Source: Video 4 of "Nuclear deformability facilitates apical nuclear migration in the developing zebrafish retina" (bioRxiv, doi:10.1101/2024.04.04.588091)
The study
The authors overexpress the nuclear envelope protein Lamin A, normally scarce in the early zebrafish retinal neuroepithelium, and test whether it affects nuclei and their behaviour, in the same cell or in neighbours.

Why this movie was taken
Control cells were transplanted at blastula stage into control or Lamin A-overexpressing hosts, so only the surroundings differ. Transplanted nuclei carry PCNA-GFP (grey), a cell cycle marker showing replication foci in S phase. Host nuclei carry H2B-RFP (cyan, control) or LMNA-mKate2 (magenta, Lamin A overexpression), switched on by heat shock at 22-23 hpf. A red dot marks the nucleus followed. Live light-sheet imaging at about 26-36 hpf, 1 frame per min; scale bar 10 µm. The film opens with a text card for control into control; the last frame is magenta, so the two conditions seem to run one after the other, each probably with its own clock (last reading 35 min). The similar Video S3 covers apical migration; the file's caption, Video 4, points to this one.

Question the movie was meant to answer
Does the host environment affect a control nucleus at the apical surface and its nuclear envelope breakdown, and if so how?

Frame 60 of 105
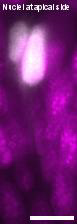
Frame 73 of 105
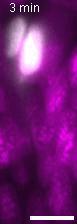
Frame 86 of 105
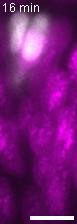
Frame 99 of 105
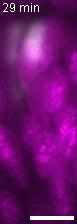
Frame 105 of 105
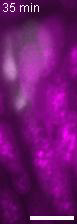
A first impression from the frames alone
A control nucleus waits apically for about 32 min among Lamin A-rich neighbours before envelope breakdown, against 4-5 min in the control host. Seen: PCNA-GFP stays nuclear until 32 min (frame 102) and fills the cell by 34 min, whereas the control donor releases it between 4 and 5 min. Known: mitotic entry is usually treated as set by the cell's own Cdk1 clock. Inference: the nuclear mechanics of neighbours may feed back on another cell's mitotic entry. The alternative is that this donor was earlier in G2 when the clip began, and there is one cell per condition.

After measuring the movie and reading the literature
Lamin A-rich neighbours delay division: already published
In one clip per condition, a normal fish retina nucleus among Lamin A-rich neighbours took about 20-22 minutes after settling at the tissue surface to break down its envelope, against 4-5 minutes in normal tissue; the paper already plots this effect, and the clip's 32 minutes includes 11-14 minutes before the nucleus had settled.

Retinal neuroepithelial nuclei move to the apical surface in G2 and break down their envelope there. Does a control nucleus wait longer among Lamin A-rich neighbours?

Untested first. The files hold no host with a different envelope protein and no Cdk1 reading, so the cause cannot be tested. This cell's replication foci lie outside the clip, so it cannot be matched for G2 age.

Seen: the donor in the control host breaks down between 4 and 5 min, the one in the Lamin A host between 33 and 34 min. That is one cell per host.

The 32-min apical wait is overstated. In the Lamin A host the nucleus rises a further 5.0 um during the first 11 min, then holds still; host drift in y is 0.5 px. The same measurement on the control finds its rise, 35 px, finished at the movie's zero. From settling, the waits are about 22 and 4-5 min. Fig 5B shows the same cell with a zero at about movie minute 13-14, giving about 20 min (by eye). The difference holds but is smaller.

Other movies are mixed. Video 5 shows late rounding in the Lamin A host, but its nucleus keeps rising for about 25 min and rounds about 5 min after settling. Video 3's followed Lamin A-host donor breaks down below its companion, with no long wait, and its control is the same cell as here.

The paper reports the finding directly. Fig 5F has medians of about 19 and 6 min, P=0.0027; about 8 of 17 Lamin A-host donors wait at least 28 min, against about 1 of 40 controls, while about 9 of 17 fall inside the control range. G2 from loss of foci is about 60 against 30 min, which answers the first reader's G2-age doubt for the group only.

The authors infer stiffer surroundings. Plated Lamin A cells are stiffer and mosaic cells show no delay. Against a simple version, the whole Lamin A line shows a smaller delay than control donors inside it, and the rounding comparison with transplanted controls is P=0.0571. Other host effects remain open.

Related papers link tissue density, adhesion or envelope tension to mitotic timing or movement; none, in the passages read, reports this neighbour effect. What is left beyond the source is a mismatch of zero times in two example clips. The finding is ordinary: already reported and plotted.

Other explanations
1. Early zero. For: 5.0 um rise in Video 4, 6-7 um in Video 5, control zero set at settling, later zero in Fig 5B. Against: about 20-22 min remain in Video 4. Accounts for 11-14 min of this clip; about 10% likely to explain the whole group effect.
2. This donor was earlier in G2 at arrival. For: one cell per host, overlapping ranges, foci not in the clip. Against: longer G2 from loss of foci in the group. Cannot be excluded for this cell; about 10% for the group.
3. A host effect other than stiffness (health, signalling, growth delay). For: the whole host overexpresses; Fig 5E anomaly above. Against: stiffness is measured, median elasticity about 460 against 250 Pa (Fig 1H, plated cells). Mosaic Lamin A cells show no delay (P=0.24), which argues for the surroundings but does not separate stiffness from other host effects. About 35% as cause of the delay.
4. The donor itself carries LMNA-mKate2. For: magenta excess 93-105 in frames 101-105, pink rounded cell. Against: field median 100-106, apical host blob 91-94; rounded donors in Video 3 look grey. About 5%, undecidable by colour.
5. Photodamage. For: GFP fades. Against: breakdown still occurs, no delay in control; light dose not compared. About 5%.

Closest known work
Nearest: the source preprint 10.1101/2024.04.04.588091 (opened). Same cells, same result, same inference. What is left as new is only the mismatch of zero times.
PMC7342018 (opened, passages): fly wing disc, cell density alters mitotic nuclear movement and rounding. Same: mechanical surroundings act on a dividing cell. Differs: movement occurs in mitosis; no Lamin A.
PMC10609122 (opened, passages): vinculin loss in chick neural tube slows apical migration and arrests G2. Same: migration and G2 exit change together. Differs: adhesion defect, not Lamin A-rich neighbours.
PMC13434721 (opened, passages): envelope tension promotes mitotic onset in cultured cells. Differs: tension on the same nucleus.
PMC7538155 (abstract opening only): nuclear crowding in zebrafish retina; no mitotic timing seen there.

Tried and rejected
Spliced frames: rejected within the limits given. Tissue drift as the cause of the rise: rejected, -0.5 px in y against 22 px. Threshold segmentation merged the donor with its left neighbour before frame 90; replaced by a ridge trace, unreliable at frames 103-105. My first control segmentation also merged two nuclei; rerun with the ridge trace. Object splitting of Video 3's Lamin A arm is unstable, so only frames with two clear objects were used. Magenta as proof of Lamin A in the donor: undecidable. Automatic matching to Fig 5B: not possible, figure files are not in the sandbox. Video 2 as a test: no donors.

